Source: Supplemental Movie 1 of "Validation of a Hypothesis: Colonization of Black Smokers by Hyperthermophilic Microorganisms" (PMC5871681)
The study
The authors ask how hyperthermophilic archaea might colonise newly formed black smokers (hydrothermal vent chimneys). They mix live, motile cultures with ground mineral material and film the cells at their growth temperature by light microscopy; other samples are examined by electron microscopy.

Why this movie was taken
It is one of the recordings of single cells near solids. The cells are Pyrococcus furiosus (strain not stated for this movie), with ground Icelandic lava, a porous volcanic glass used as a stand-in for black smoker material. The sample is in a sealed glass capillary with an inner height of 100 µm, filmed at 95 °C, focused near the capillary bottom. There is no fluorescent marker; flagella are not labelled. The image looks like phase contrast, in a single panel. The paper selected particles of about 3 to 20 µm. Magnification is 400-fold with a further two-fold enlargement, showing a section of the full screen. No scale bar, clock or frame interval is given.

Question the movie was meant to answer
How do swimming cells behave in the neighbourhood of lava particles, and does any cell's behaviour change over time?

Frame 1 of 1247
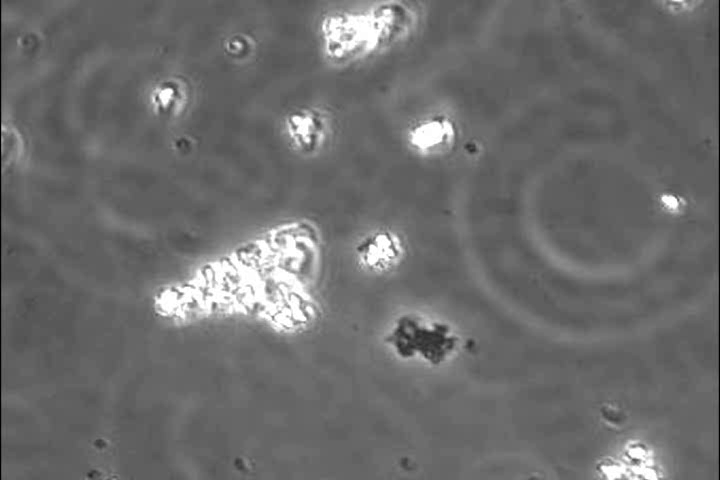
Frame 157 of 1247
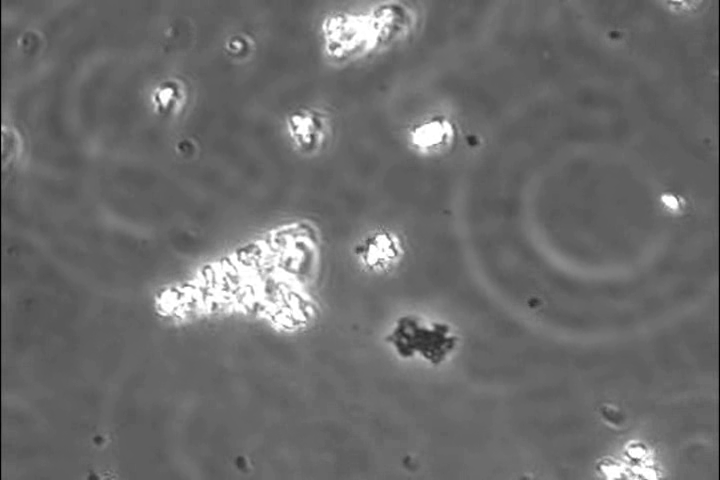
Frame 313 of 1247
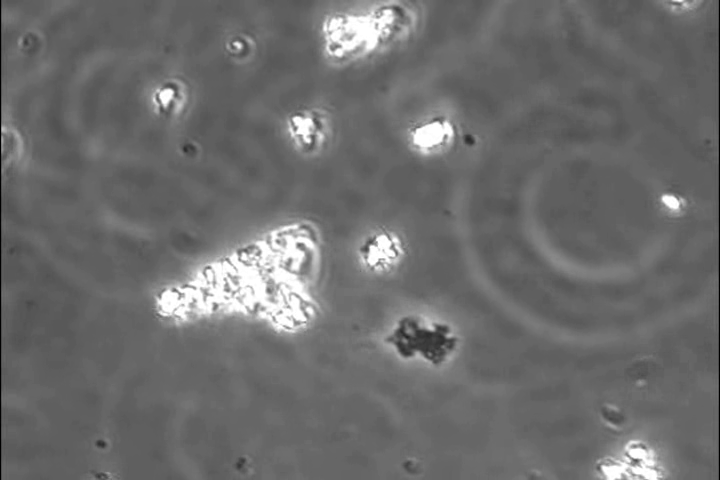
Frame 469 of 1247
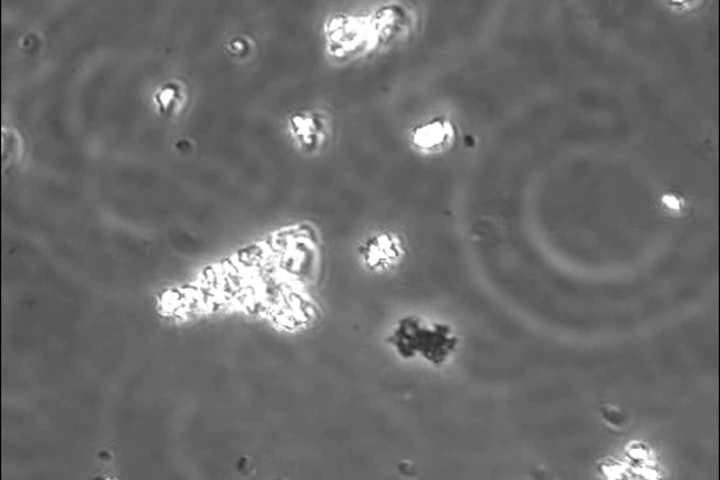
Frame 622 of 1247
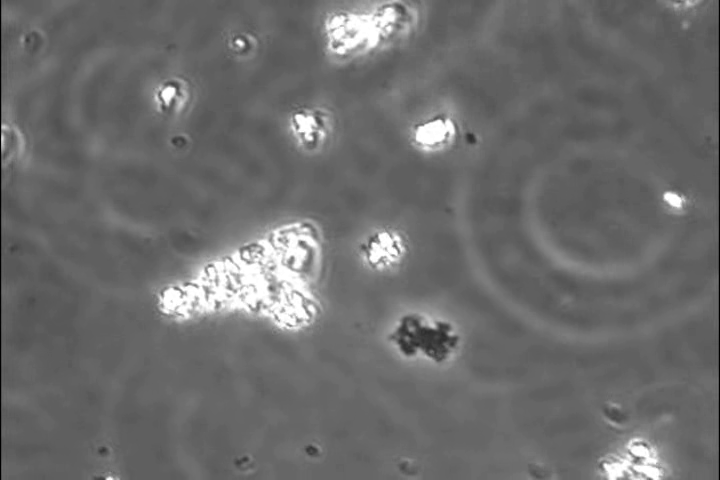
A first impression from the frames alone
One cell goes from circling on a tether to a motionless stand-off to being held against lava. Seen: the dark body alternates between the flank and the outer corner (36, 143, 178 against 157, 214, 285). It is hardly visible at 250, when it may lie over or behind the grain. It stands clear of the flank at 321 and 356, and from 392 only a smaller, fainter body remains there. The denser views described in the notes gave one-way circling about every 15 frames. Established: archaella both drive swimming and bind surfaces in this species. Inference: this could be the step from a few-filament, motor-turned hold to a many-contact hold, caught in one cell. It is the clearest change of behaviour beside lava in the movie. That the later flank body is the same cell is probable, not proven.

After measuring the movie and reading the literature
Cell circles lava grain, stops, then stays on
In one of three tracked cells in this 95 °C movie, a cell swung round the corner of a lava grain one way for about thirteen turns, stopped, stood almost still just off the grain for about fifty frames, then moved in within about a dozen frames and stayed.

First, what could not be tested: filaments are invisible, there are no dead or archaella-less cells, the frame rate is not given and only every third frame was available. Mechanism is therefore inference, and the case is one cell: 1 of 3 bodies tracked here, and 0 of 5 other movies opened.

The reader's sequence is nevertheless in the pixels. I registered the movie on the large lava particle and followed the dark cell beside the small grain. For the first hundred frames it moves between flank and top corner with no net direction. From about 103 to 304 it goes round clockwise on screen, with no flank-upper or upper-top reversal in 28 such steps, reaching the top every 14.1 ± 3.5 frames over 13 intervals. It then lies at the flank (307-316), swings out, and stands nearly still at 325-376 with its long axis towards the grain. Between 376 and 388 it moves in about 8 px and its axis appears to turn, although masking may add to that. It then stays to at least frame 620 with scatter of a quarter pixel. Subtracting a cell-free image shows that the remaining spot is not grain. After about 700 focus changes hide its fate.

What does it mean? Turning one way at one corner favours a live cell on a short link, driven by its motors. Archaella are natural candidates, since they serve swimming and adhesion in this species. The final hold could reflect added contacts, a collapsing link, active pulling, or swimming in; the movie cannot choose. Two findings weaken the reader's 'few to many contacts' story. The cell had already lain within about 2 px of its final place before standing off. And a neighbour steadied at almost the same time as the halt; coincidence is favoured, a local cause not excluded.

The source paper cites this movie for cells that 'tremble' 1-3 µm from a particle before attaching, says that the last step takes at most 1-3 s, suggests a pilus-like pull, and proposes that some flagella hold while others turn. The broad event and most of the interpretation are the authors'. Figures 1 and 3 do not show the sequence. What is left as new is the one-way turning, its interval, and the still stand-off between stopping and moving in. Tethered Pseudomonas also spin, then stop and attach; Sulfolobus retracts pili. This is a measured single case of a known kind of transition.

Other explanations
Filament retraction (type IV pilus-like): fits the quick 8 px closing and is raised by the authors; a collapsing link or the cell swimming in fits equally. About 0.25 for the final step; untested.
Cell left, other object or grain detail remained: disfavoured by the continuous body in samples 376-391 and the cell-free subtraction. About 0.05; two frames between samples are unseen.
Passive Brownian motion on a tether: does not give 13 turns without reversal; may explain frames 1-100. About 0.1 for 103-304.
Untethered swimming trapped at the grain and glass: possible; the orbit fixed at one corner makes it less likely. About 0.2.
Shared local disturbance: the neighbour's mean frame step fell from 0.41-0.60 px to 0.13-0.17 px near frame 310, within a few samples of the halt. Grain sharpness and field brightness do not change and the free-standing spot does not steady, so coincidence is favoured, but this is not excluded.
Aliased direction: unlikely, since the slow last loop (289-304) turns the same way.

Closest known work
Nearest: PMC5871681 (source, opened): same movie and same broad event. Left as new: the direction and interval of the turning, and a halt and still stand-off before the last approach, in one cell.
PMC6855561 (opened passages): Pseudomonas tethered by the flagellum spin, then most stop and attach along the long axis within 5-15 min; same order of events, but a bacterium, antibody-coated glass, and many cells with mutants.
PMC11178785 (opened passages): Sulfolobus adhesion pili retract and drive twitching; archaella suggested to tether; other species and filament, no spin-to-hold sequence in the passages read.
PMC4263178 (opened passages): P. furiosus flagella serve swimming and adhesion; no single-cell sequence in the passages read.
PMC12423643 and PMC12024892 (opened passages): near-surface swimming; archaellum review; no tethered transition found in the passages read.
PMC6534597 (abstract only): marker rotation on Halobacterium archaella.

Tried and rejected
Went against or failed: no net direction in frames 1-100. Angle about three guessed pivots summed to -402, -18 and -2159°, all clockwise but far from the -4,680° of 13 full turns and with 21-27 opposite steps (frames 1-304, hidden phases and pivot guess included), so it was not used. Fourier period unstable: about 11 frames overall; 15, 12 and 16 by segment. Neighbour steadied near frame 310. Flank contact at 307-316 before the stand-off. Signal loss after about 700. Automatic period search: the known cell scored 0.75-0.80 while circling and 0.39-0.49 after, but vibration and passing cells in other places scored as high.
Rejected explanations: stage drift (below 1 px until about 610); remnant as grain texture (subtraction); field-wide trigger near 305 (no sharpness or brightness change). Ignored as contaminated: neighbour track at 395-430 (passing cell), small-grain track at about 740-757 (focus episode).

